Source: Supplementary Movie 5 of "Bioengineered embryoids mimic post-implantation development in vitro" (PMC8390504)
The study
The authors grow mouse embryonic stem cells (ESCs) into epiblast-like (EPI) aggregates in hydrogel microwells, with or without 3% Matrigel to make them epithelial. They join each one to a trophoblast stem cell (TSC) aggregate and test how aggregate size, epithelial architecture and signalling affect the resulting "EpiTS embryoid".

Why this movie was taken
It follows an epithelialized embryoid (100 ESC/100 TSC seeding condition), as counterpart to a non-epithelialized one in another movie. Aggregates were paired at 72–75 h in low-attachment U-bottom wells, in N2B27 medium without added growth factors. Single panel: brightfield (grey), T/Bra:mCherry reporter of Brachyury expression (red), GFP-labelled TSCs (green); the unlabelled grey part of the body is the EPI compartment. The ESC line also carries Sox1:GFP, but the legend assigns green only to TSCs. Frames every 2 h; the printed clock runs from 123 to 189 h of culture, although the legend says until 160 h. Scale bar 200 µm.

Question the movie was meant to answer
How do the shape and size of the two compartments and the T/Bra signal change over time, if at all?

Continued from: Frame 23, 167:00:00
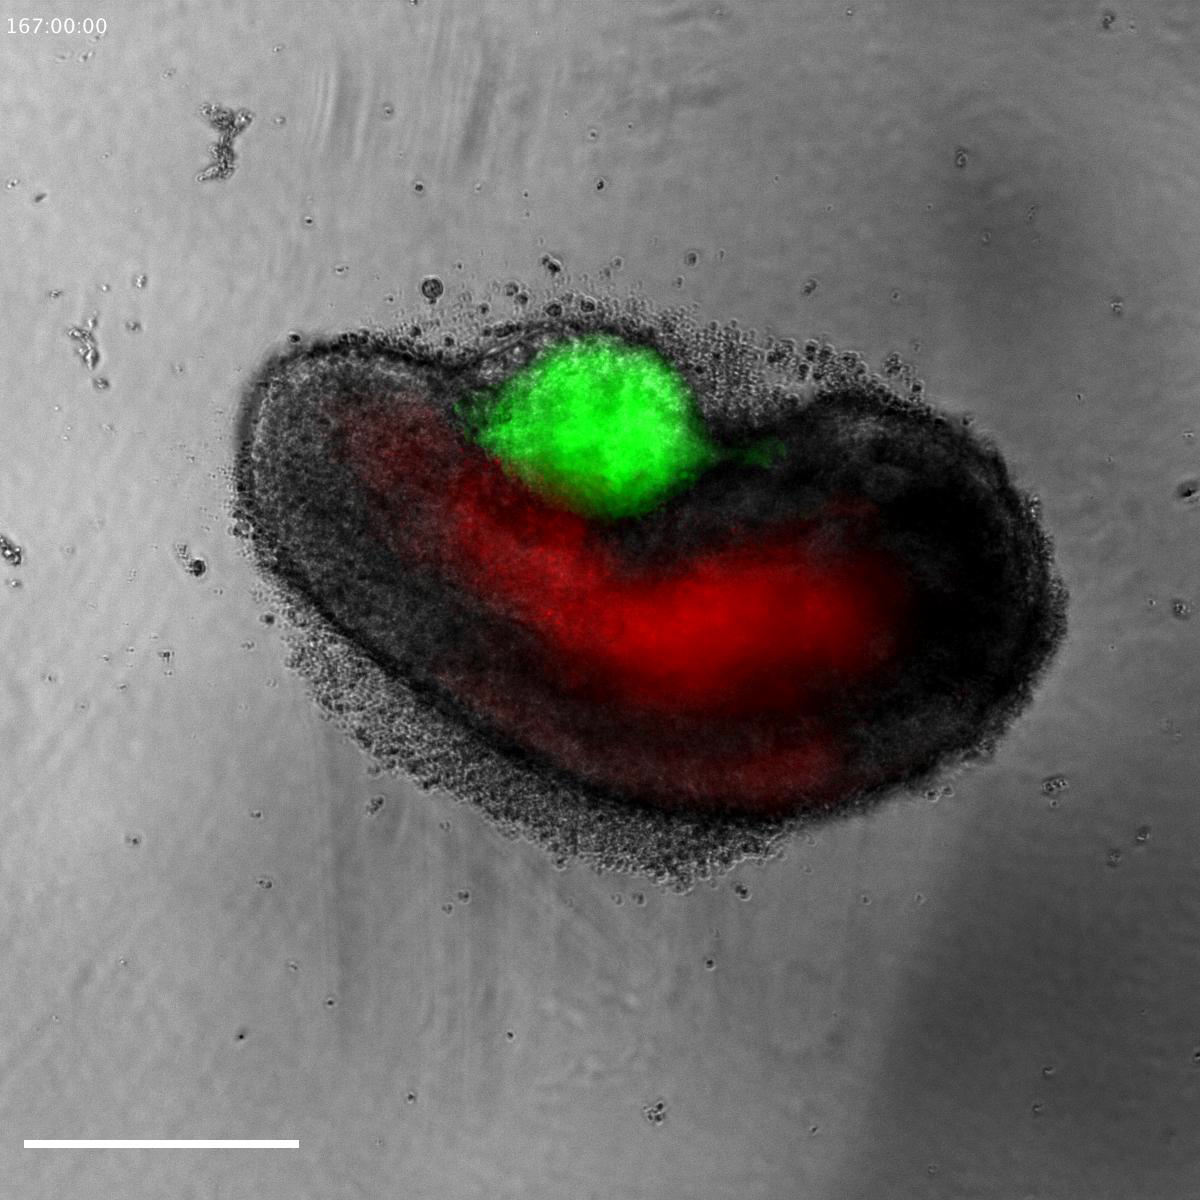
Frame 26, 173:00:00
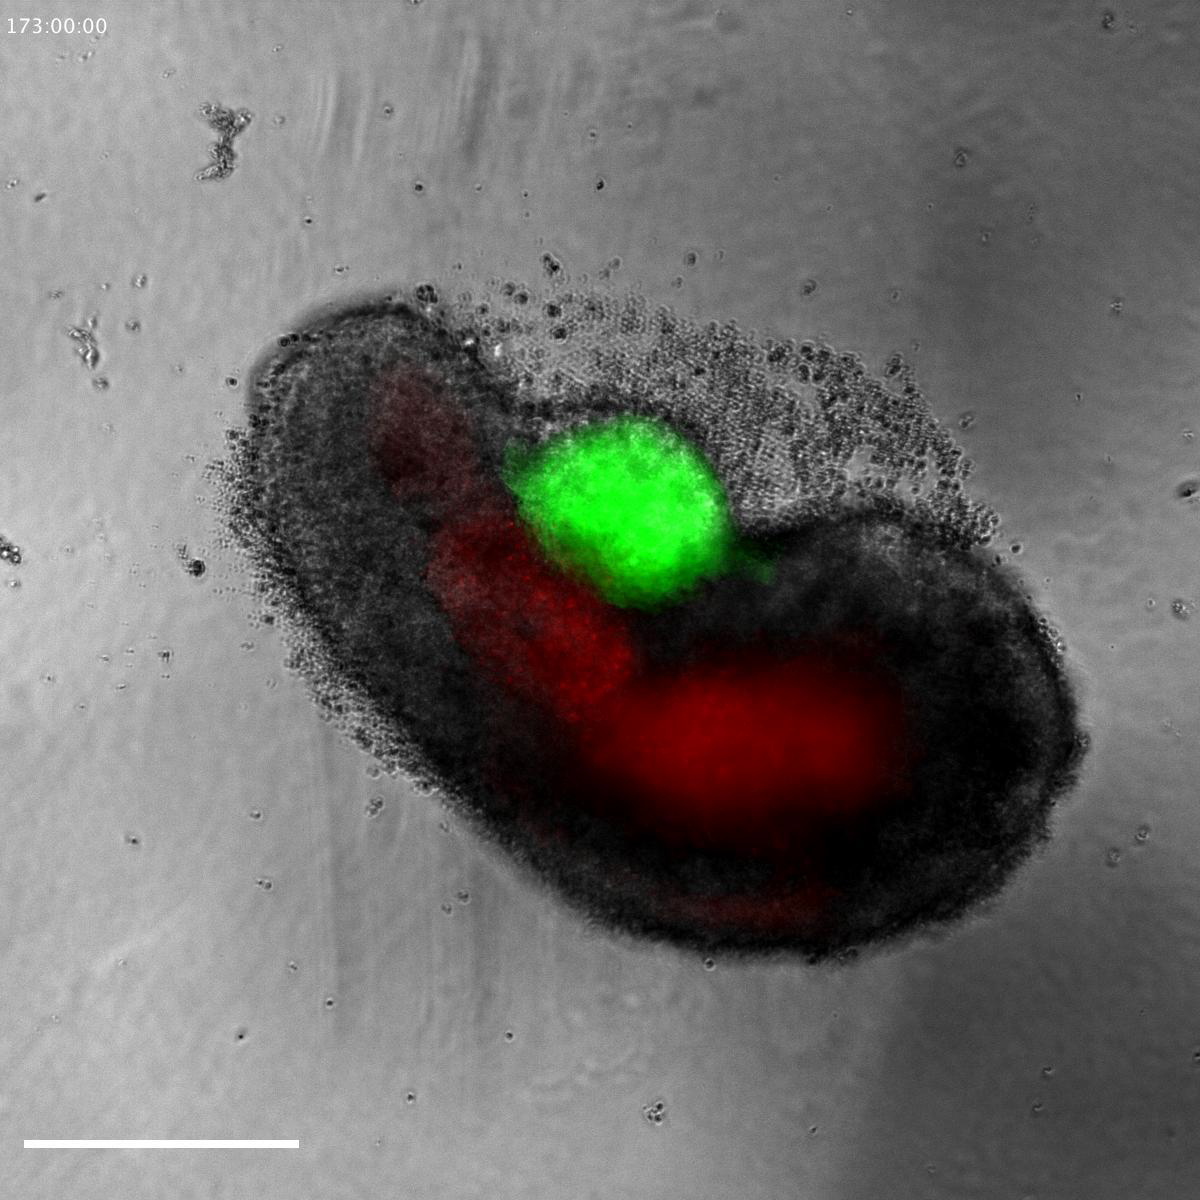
The EPI is still growing, but elongation has slowed and T/Bra reporter is disappearing from its axial stripe piece by piece. The body lengthens modestly, from roughly 620 to 665 µm, while the lobe holding the brightest T/Bra signal also broadens. That favors continued proliferation or swelling over convergent extension.

The stripe resolves into three unequal domains: a faint patch in the narrower lobe, cut off by a gap, a middle patch beside the TSCs, and a dimming core in the larger lobe. The band opposite the TSCs fades further. Local T/Bra shutdown with dilution of residual mCherry could leave such pieces. Segmentation should not be inferred: the middle patch looks sharper than the blurred core, so the pieces probably lie at different depths.

The TSCs stay compact, sorted and similar in size. As the embryoid swings farther around, it uncovers more of the granular carpet on the notch side and covers the one opposite, which fits settled debris being exposed.

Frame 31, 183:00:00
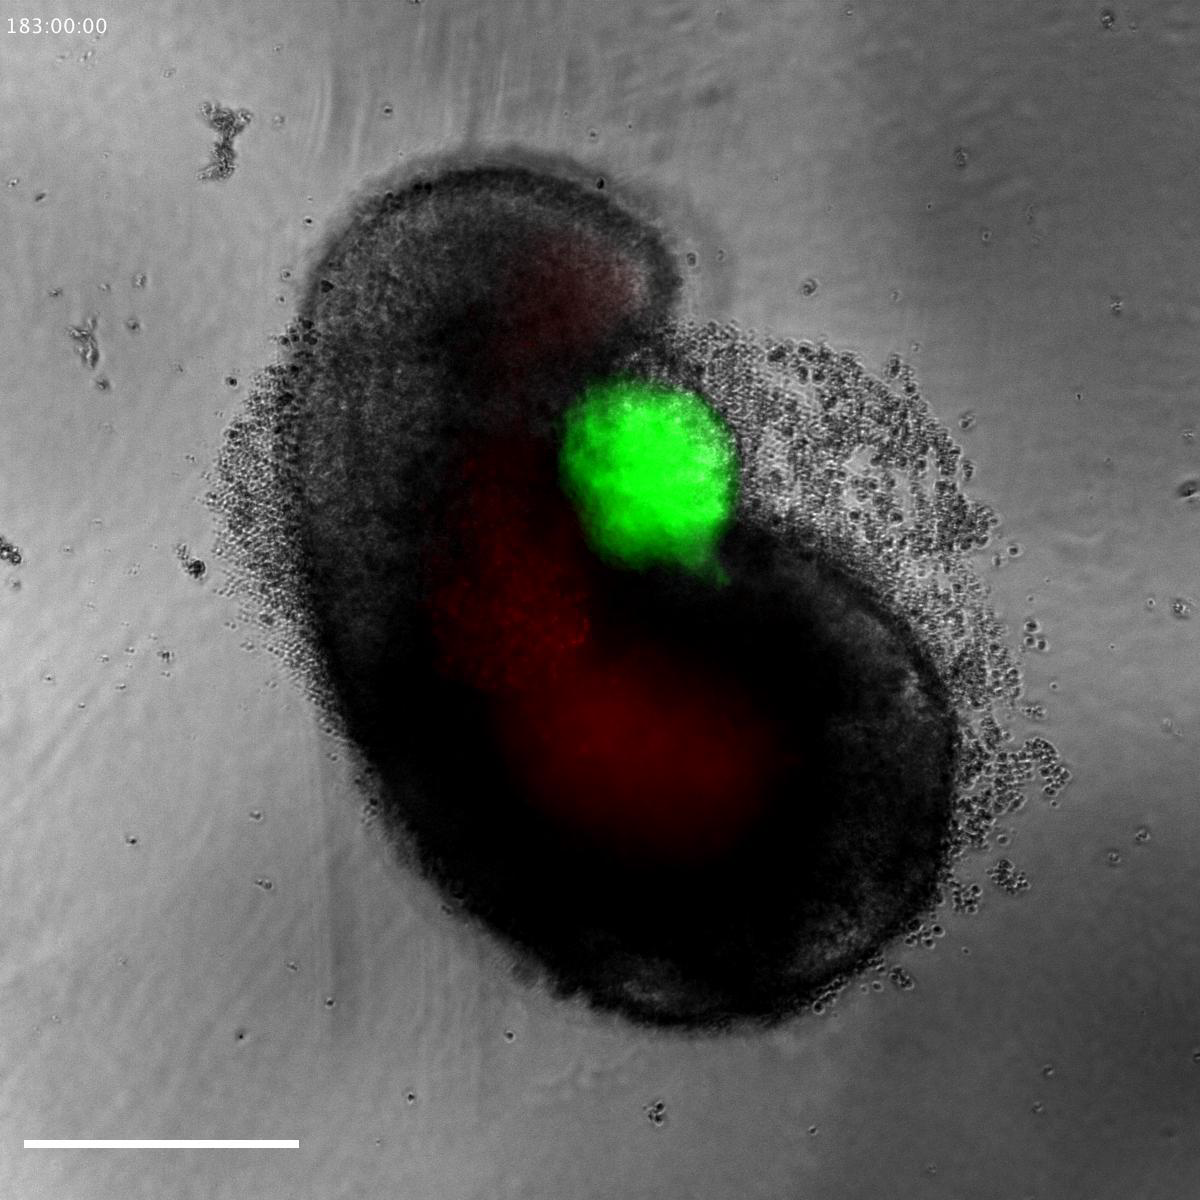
The EPI has shifted from lengthening to thickening and bending. Its end-to-end span stays near 680 µm, but the narrower lobe broadens from roughly 160 to 200 µm and steadily curls around the TSCs, deepening the notch on its side. The larger lobe rounds up, while the tissue opposite the TSCs stays near 190 µm deep. Growth of the EPI around a TSC mass that does not expand could force this bend, although turning out of the plane could mimic part of it.

T/Bra reporter declines further: the wall band opposite the TSCs disappears by about 177 h, and the middle patch and core dim, the core by nearly half. The narrower lobe's faint patch persists near its inner flank, even brightening slightly before 183 h, so loss is uneven. Shutdown with mCherry dilution still fits, though thicker, darker tissue may also absorb light, and all three patches look dimmer together at 183 h.

The TSCs stay bright and sorted but look about 10% smaller in area, through compaction, cell loss or a changed viewing angle. Their faint strand shortens to a point where they meet the larger lobe, suggesting retraction or reorientation rather than invasion.

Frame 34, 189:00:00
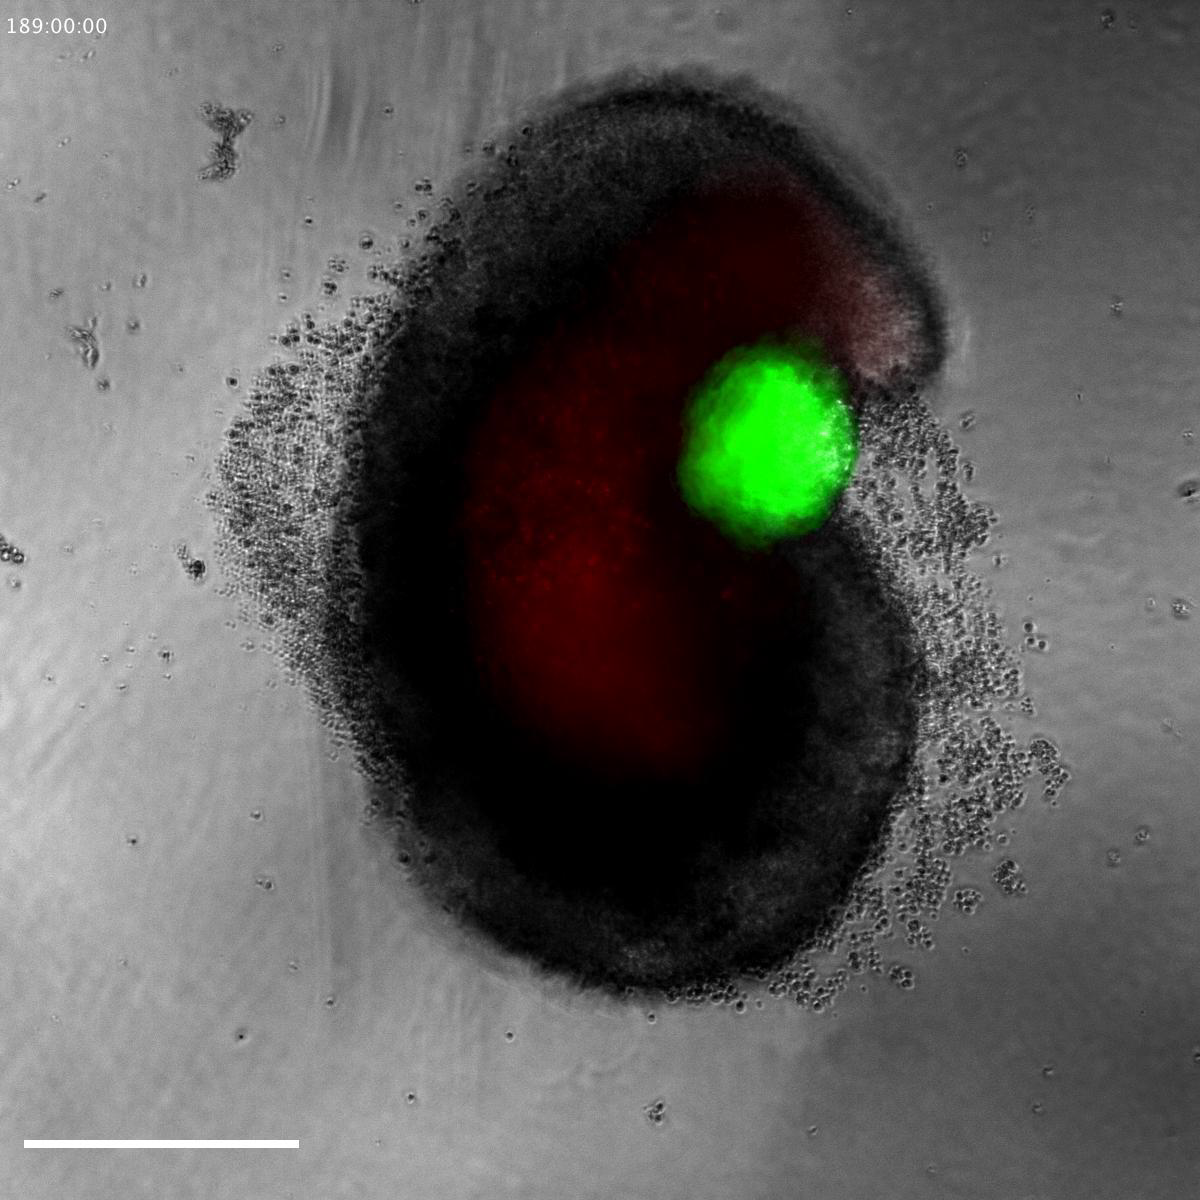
The EPI keeps bending around the TSCs, making the body a C. The narrower lobe lengthens into a hooked tip that passes the TSCs' outer side, while EPI depth opposite them increases from about 190 to 245 µm. End-to-end span stays near 670 µm, so growth is going into curvature and thickness; unequal growth around a non-expanding TSC mass fits, though the embryoid also turns, and rolling could exaggerate both changes.

The T/Bra decline levels off. Summed reporter rebounds from the dim 183 h view to about its 181 h level and holds there. It still falls slightly in the larger lobe's core, but the middle patch brightens, the narrower lobe's patch broadens into its tip and dim signal fills the gap, leaving one continuous arc along the concave side. This weakens my piecemeal-loss reading: the fragments were probably one domain partly hidden by depth, though renewed T/Bra expression remains possible.

The TSCs stay sorted and about 125–140 µm across, with steady area, arguing against continued shrinkage. Their strand shortens and disappears by 189 h, so no lasting invasion is visible. Overall, the EPI grew and bent while T/Bra peaked, declined and settled at a low level.

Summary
The embryoid joins epithelialized EPI tissue, which can respond to streak-inducing signals, to TSCs, a likely source of such cues. At 123 h T/Bra reporter marked one EPI patch against the TSC border, so symmetry had already broken. By 131 h the signal had spread inward, and by 141 h it filled the TSC-facing EPI and one flank while the far wall stayed weak or negative. BMP/Wnt induction with Wnt/Nodal feedback probably drives this, as in the embryo, but the movie shows no signalling directly. Reporter peaked at about 147–149 h, then fell, first in the flank beside the TSCs and along their border, probably through T/Bra shutdown and dilution of stable mCherry. The EPI meanwhile lengthened past the TSCs in both directions; the body grew from about 300 µm at 123 h to 465 µm at 157 h and 665 µm at 173 h. It then thickened and curled into a C around the sorted, non-expanding TSCs. T/Bra levelled off in the last hours, leaving a dim arc at 189 h.

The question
The movie answers clearly for this one embryoid in outline, and partly in detail. The EPI enlarges severalfold in projected area and changes from rounded to elongated to C-shaped (123, 157, 173 and 189 h). The TSCs change from a broad cap to a rounded mass about 125–140 µm across, losing roughly 15% of their projected GFP area overall. T/Bra starts as a localized patch (123 h), becomes broad and strong but still polarized (141 h), then contracts and dims (from 149 h) to a low plateau (181–189 h). Saturation, depth, rotation and darkening tissue leave peak level, late pattern and true volume uncertain. One embryoid cannot show how typical this is, or that epithelialization or TSCs caused it: in another epithelialized embryoid (Supplementary Movie 7) T/Bra appears later, beside the TSCs, and is still strong at one end at 182 h. The clock also runs beyond the legend's 160 h.

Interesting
First, the EPI extends at both ends without a T/Bra-positive leading tip (157–173 h), unlike elongating gastruloids [PMC5702072] and unlike the non-epithelialized counterpart (Supplementary Movie 6), where a T/Bra-positive tip grows out by 164 h. Growth may be distributed, with T/Bra marking an axial mesoderm-like population. The pattern is fairly certain here, the identity is not. Light-sheet tracking with EdU, FOXA2, TBX6 and SOX2 staining would test it.

Second, a weak T/Bra band in the wall opposite the TSCs, part of the broad domain at its peak, becomes isolated beside a curved seam by 157 h and fades by about 177 h. It could be a separating mesoderm- or endoderm-like layer, or a fold. Confidence is low; sections stained for laminin, E-cadherin, SOX17 and T/Bra would distinguish these.

Third, the TSCs never expand while the EPI curls around them. TSCs need FGF4 and start to differentiate without it [PMC10418709], so here they may differentiate or balance division with death, and could anchor the concave side. In Supplementary Movie 7 the GFP area also shrinks after 146 h. Stasis is fairly certain, mechanical constraint speculative. CDX2, EdU and caspase-3 staining, FGF4/heparin addition, and cutting away the TSCs at about 165 h would test both.

